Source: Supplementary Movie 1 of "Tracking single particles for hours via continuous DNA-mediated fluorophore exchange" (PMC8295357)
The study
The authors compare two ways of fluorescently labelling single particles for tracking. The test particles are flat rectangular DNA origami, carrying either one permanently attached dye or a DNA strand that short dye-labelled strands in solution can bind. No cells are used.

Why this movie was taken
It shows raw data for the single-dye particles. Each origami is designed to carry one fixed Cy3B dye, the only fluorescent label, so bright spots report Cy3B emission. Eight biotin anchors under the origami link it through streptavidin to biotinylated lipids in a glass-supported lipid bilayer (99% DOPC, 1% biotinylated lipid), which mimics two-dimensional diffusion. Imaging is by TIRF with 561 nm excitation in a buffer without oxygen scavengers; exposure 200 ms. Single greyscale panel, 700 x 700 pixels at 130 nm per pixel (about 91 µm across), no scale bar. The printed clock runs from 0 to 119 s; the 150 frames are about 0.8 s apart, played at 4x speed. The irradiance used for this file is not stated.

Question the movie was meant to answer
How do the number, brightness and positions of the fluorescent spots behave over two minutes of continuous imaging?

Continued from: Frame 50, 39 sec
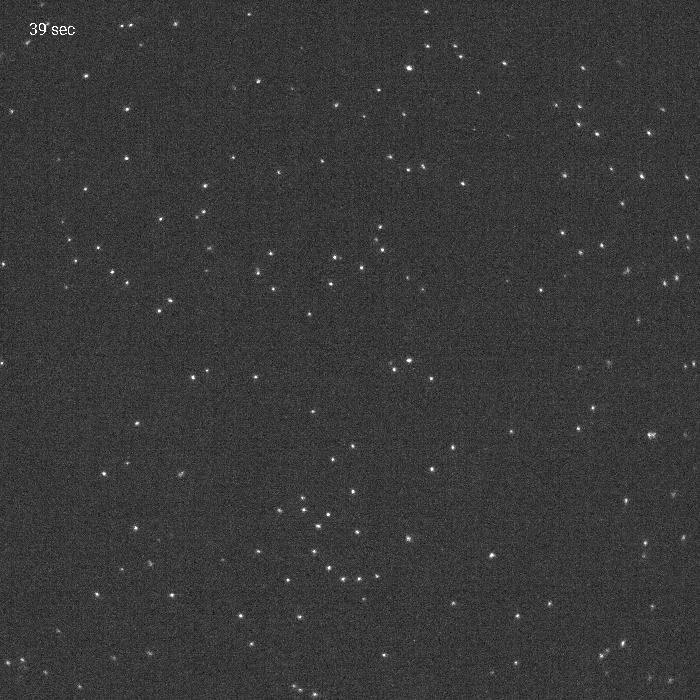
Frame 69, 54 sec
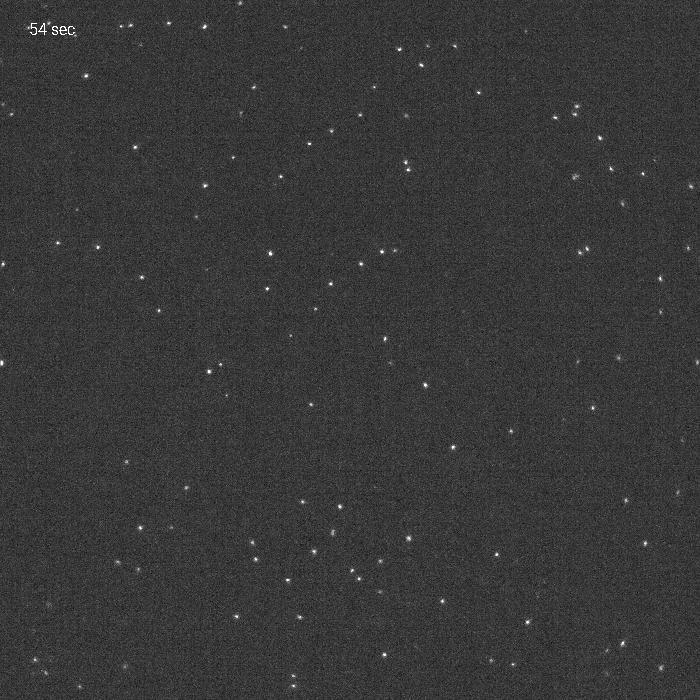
Cy3B loss keeps thinning the emitting population, by about 30% in 15 s. That is roughly 2.4% of emitters lost per second, against about 3.5% over the previous 12 s and more than 5% in the first 15 s, so the risk per surviving emitter is falling. The typical survivor is also about a fifth dimmer than at the start. Most followed particles keep their own brightness, so dim emitters are probably outlasting ordinary ones. Left of centre, one isolated origami vanishes early with no newcomer nearby. Another wanders more than 4 µm, emits for most of the interval, then also goes; abrupt bleaching fits both.

The right cluster candidate is now down to ordinary brightness, as if only one of its dyes remains active. Near the top, a bright spot opens into two dimmer neighbours, most simply an overlap undone.

Many origami have kept their places, including ones I noted as pinned, so stage drift is negligible. In the lower-left arc, one member stays fixed while its neighbour creeps about 3 µm, which argues against a single pinned structure. A pair left of centre shifts roughly 2 µm together while 1–2 µm apart, too far for direct binding; chance or a shared membrane feature could explain it.

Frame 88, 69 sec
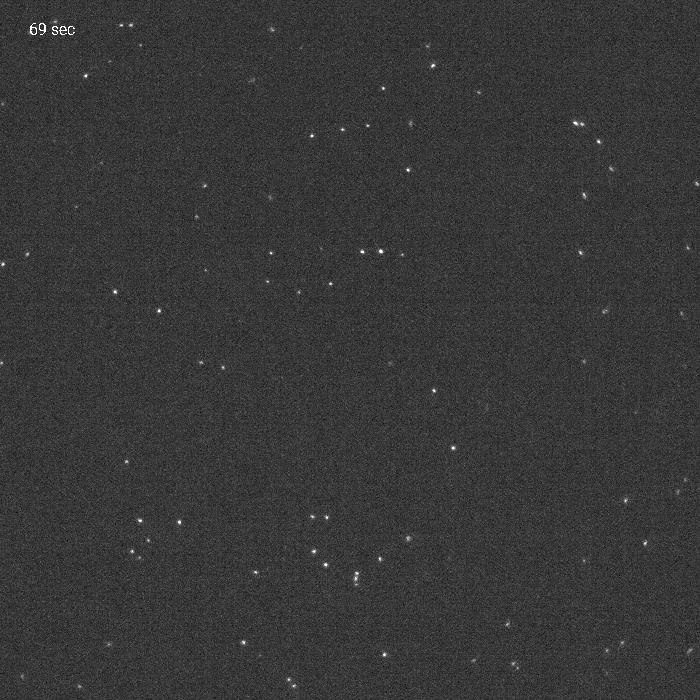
Cy3B bleaching continues, more slowly again: about a quarter of the emitting origami are lost in 15 s, a rate about a third of that at the start. Spots less than half as bright as the typical starting particle have hardly fallen in number since early on, while ordinary ones have fallen many-fold. A dim, long-lived class, perhaps dyes in a protected or weakly emitting state, or fluorescent contaminants, therefore makes up a growing share of what is left. Arrivals from outside the field could add to it.

Pinned particles give the clearest losses. Low in the bilayer, one origami holds its place and emits steadily for about 13 s, then is absent in the last frame with no newcomer beside it. Above centre, one of a close pair disappears early while its partner stays fixed, consistent with bleaching or departure.

Diffusion still reshuffles the others. Below centre, a third particle joins a slow pair, and all three stay within about 1–2 µm for several seconds; weak association or a shared membrane defect is possible. Left of centre, the pair I probably noted as moving together opens to nearly 3 µm, favouring chance.

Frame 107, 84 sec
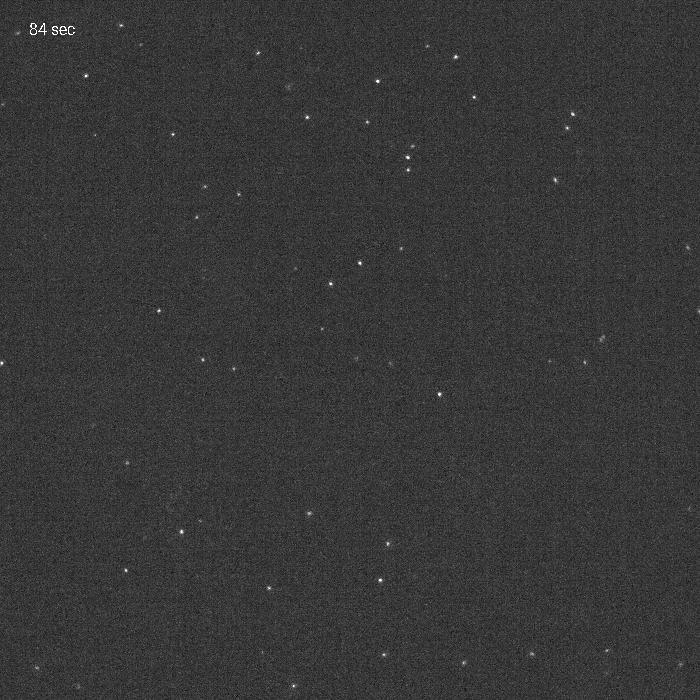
Cy3B bleaching takes about a third of the emitting origami in 15 s, against about a quarter before. With so few left, that difference could be scatter, and the rate is still only about half that at the start. The typical survivor is now about two thirds as bright as a starting particle, because dim emitters make up about three in ten of those left.

The left cluster candidate completes its staircase. It stays put at single-dye brightness for over 40 s, drops to less than half near 80 s and is dark by about 82 s. A partly dimmed dye before final loss, or a last weak emitter, could give that low step.

Pinned particles again give clean losses. Just below and right of centre, one holds its place and emits until about 82 s, then is absent at 84 s with no newcomer beside it. Near the top, one of two motionless neighbours vanishes near 78 s while its dimmer partner stays.

The lower-middle group falls from about nine particles to three. Within it, the slow trio I allowed might be associated loosens, and two probable members end up nearly 4 µm apart before one is lost, favouring chance proximity. Above centre, two mobile particles come within about 2 µm of a pinned one, so diffusion persists among the survivors.

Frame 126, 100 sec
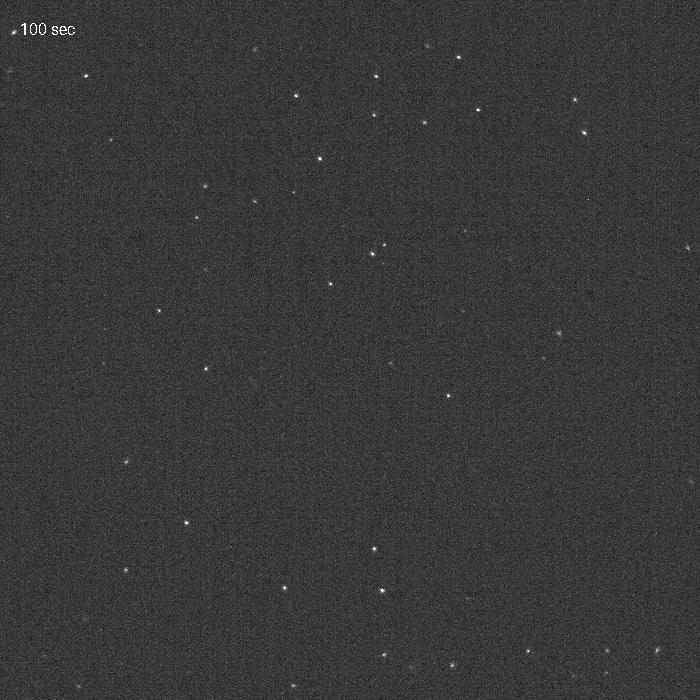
Cy3B bleaching continues, but gains now partly offset it: the emitting population falls by only about an eighth in 15 s.

Left of centre, a pinned emitter recovers from the dark. Its site has held a bright particle since the first frame, at first nearly twice as bright as a single-dye spot, then weak and fluctuating from about 38 s. It is dark at 84 s, bright again by about 88 s, dims and brightens, and is nearly gone at 100 s, all at one position. A reversible dark state explains this better than a new arrival, and net counts therefore mix losses with recoveries.

Losses remain mostly single. In the trio above centre, one member is gone by 87 s, while the lowest holds its place until after 92 s and is absent at 95 s. Bleaching fits both, although the first could have moved off.

Diffusion persists. An upper-right pair opens from about 2 to 4.5 µm, so it was not bound, while two particles near the centre close from nearly 6 to 2 µm. Several pinned neighbours stay put. Brightness is mixed among survivors: well over a third are now less than half as bright as the typical starting particle.

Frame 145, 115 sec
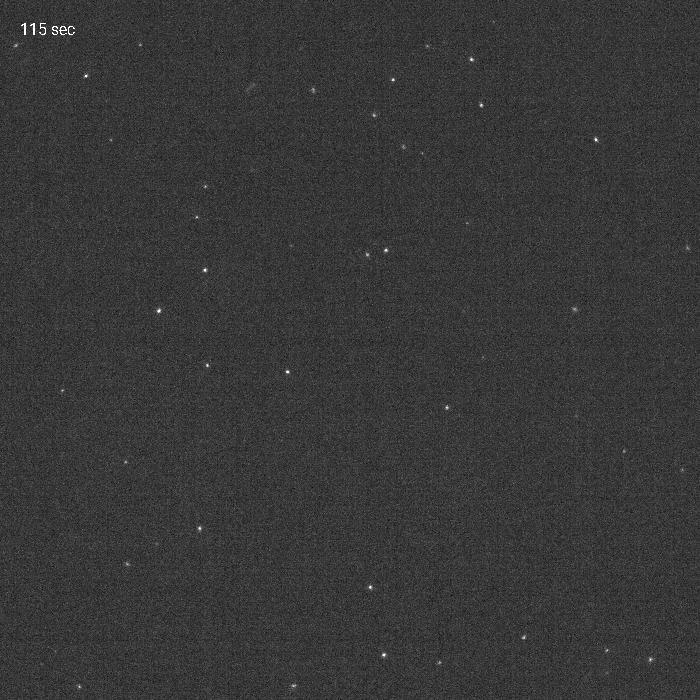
Reversible dark states now have repeated support beside permanent Cy3B loss. The pinned particle left of centre from my last note is nearly dark at 100 s, bright at 102 s, faint at 104 s, bright again by 107 s, and dimmer at 112 s, all at one position. It also fluctuates between several brightness levels and began brighter than one dye, so it may carry several dyes or be a fluorescent contaminant.

Other losses are not recovered in the frames sampled. Above centre, a fixed origami emits until about 108 s and is absent from 110 s on. Between 102 and 104 s, one member each of an upper-right and a lower-middle pair disappears while its partner continues. One-step bleaching fits, though longer dark intervals remain possible.

About a tenth of the emitting population is lost, because new or recovering spots partly offset bleaching. About four in ten of the remaining spots are less than half as bright as the typical starting particle, and many of these dim ones lose little brightness over tens of seconds. Near the centre, two particles close to about 1 µm, then open to roughly 2.5 µm, so diffusion persists.

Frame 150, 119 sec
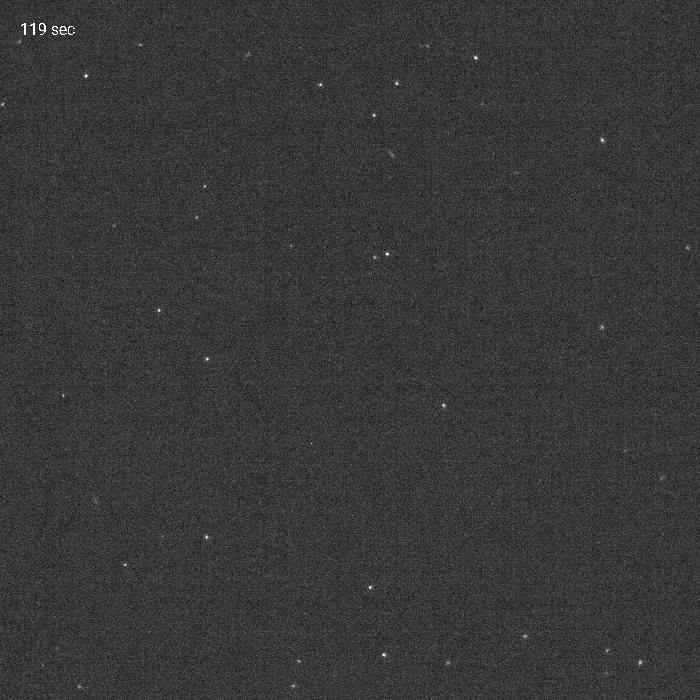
Cy3B loss continues one particle at a time, with little net change in 4 s. Left of centre, an isolated origami creeps less than a micrometre, emits steadily until 117 s, then is gone with no newcomer beside it, as one-step bleaching predicts. In the upper right, another fades to a trace only in the last frame, possibly a dye failing mid-exposure.

The pinned blinker left of centre doubles in brightness for two frames, back to about its level at 107–111 s, halves again at 118 s, and is dark at 119 s. Repeated changes between levels at one place still fit several dyes or a contaminant better than one Cy3B, and its darkness may be temporary. A particle appearing at the left edge by 117 s may have diffused in, offsetting a loss.

One survivor on the right moves over 4 µm while several pinned ones stay put. After two minutes, about 45 of more than a thousand resolved spots still emit, and roughly four in ten of those are less than half as bright as the typical starting particle. The bilayer stays fluid for mobile rafts, so dye lifetime, more than any visible loss of mobility, limits how long they can be followed.

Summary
DNA origami rafts, anchored through biotin and streptavidin to lipids, diffuse in a fluid supported bilayer and are seen only while their Cy3B emits. More than a thousand separate spots emit at 0 s. Rafts move up to about a micrometre between frames, so bright spots form and split as neighbours pass. High brightness often meant overlap, but two very bright, nearly still particles in the lower half probably carried several dyes. The left one descends in steps to single-dye brightness at 35 s and is dark by about 82 s; the right one reaches single-dye brightness by about 45 s.

Bleaching, probably oxidative because oxygen was not scavenged, halves the population in about 13 s and leaves about 120 spots at 54 s and 45 at 119 s. Single particles usually vanish abruptly. The dimmest spots hardly fall in number, so they make up a growing share of survivors. The mobile and immobile shares of followed particles stay much the same, so emission fails before mobility does.

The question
The number of spots falls by about 96% in two minutes, at nearly 6% per second over the first 15 s and about 1% per second after 84 s. Most followed particles keep their own brightness until they vanish, but the typical spot is about a fifth dimmer by 54 s and little more than half its starting brightness at the end, because dim emitters outlast ordinary ones. Positions wander independently for mobile rafts, and about four in ten followed particles stay put.

The movie answers clearly for number and brightness, and summed emission confirms that early losses are not an effect of overlap. It answers only partly for positions: early crowding and the 0.8 s interval prevent secure identities. It cannot separate bleaching from long dark states or exchange across the field edge in every case, and without the irradiance the lifetime cannot be generalised. In the companion movie of origami with exchangeable dye strands, bright spots fall only by about a third in 10 minutes, though imaging conditions may differ and some spots there may be unbound strands.

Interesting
1. Emitter loss is not a single exponential. Counts fit a fast part of about 13 s (roughly 80%) and a slow part of about 65 s. Loss is similar in all parts of the field, which makes uneven illumination an unlikely cause. A dim class that falls only from about 28 to 18 spots, while ordinary spots fall from over 600 to about 15, explains some of the slowing but not all. Mixed dye environments, recovery or arrivals could supply the rest. Repeating at several irradiances, with oxygen removed, and on bilayers with unlabelled origami would test it.

2. About a dozen emitters hold one position from early in the movie to 119 s, and about half of these are dim from near the start. They may be contaminants, weakly emitting dyes or pinned rafts. Yet pinning does not seem to protect dyes: immobile particles make up about 30–40% of those followed at 8, 24, 48, 79 and 111 s. I am confident of the immobility, less of the identity. Dye-free bilayers and bleaching-step counts would help.

3. One pinned particle left of centre emits from 0 s at nearly twice single-dye brightness, weakens after about 22 s, then flickers between several levels, most strongly from about 88 s, and is dark at 119 s. Several dyes with reversible dark states or a contaminant fit better than one Cy3B. I am confident of the blinking, unsure of identity. Faster intensity traces, photon antibunching and dye-free controls would help.

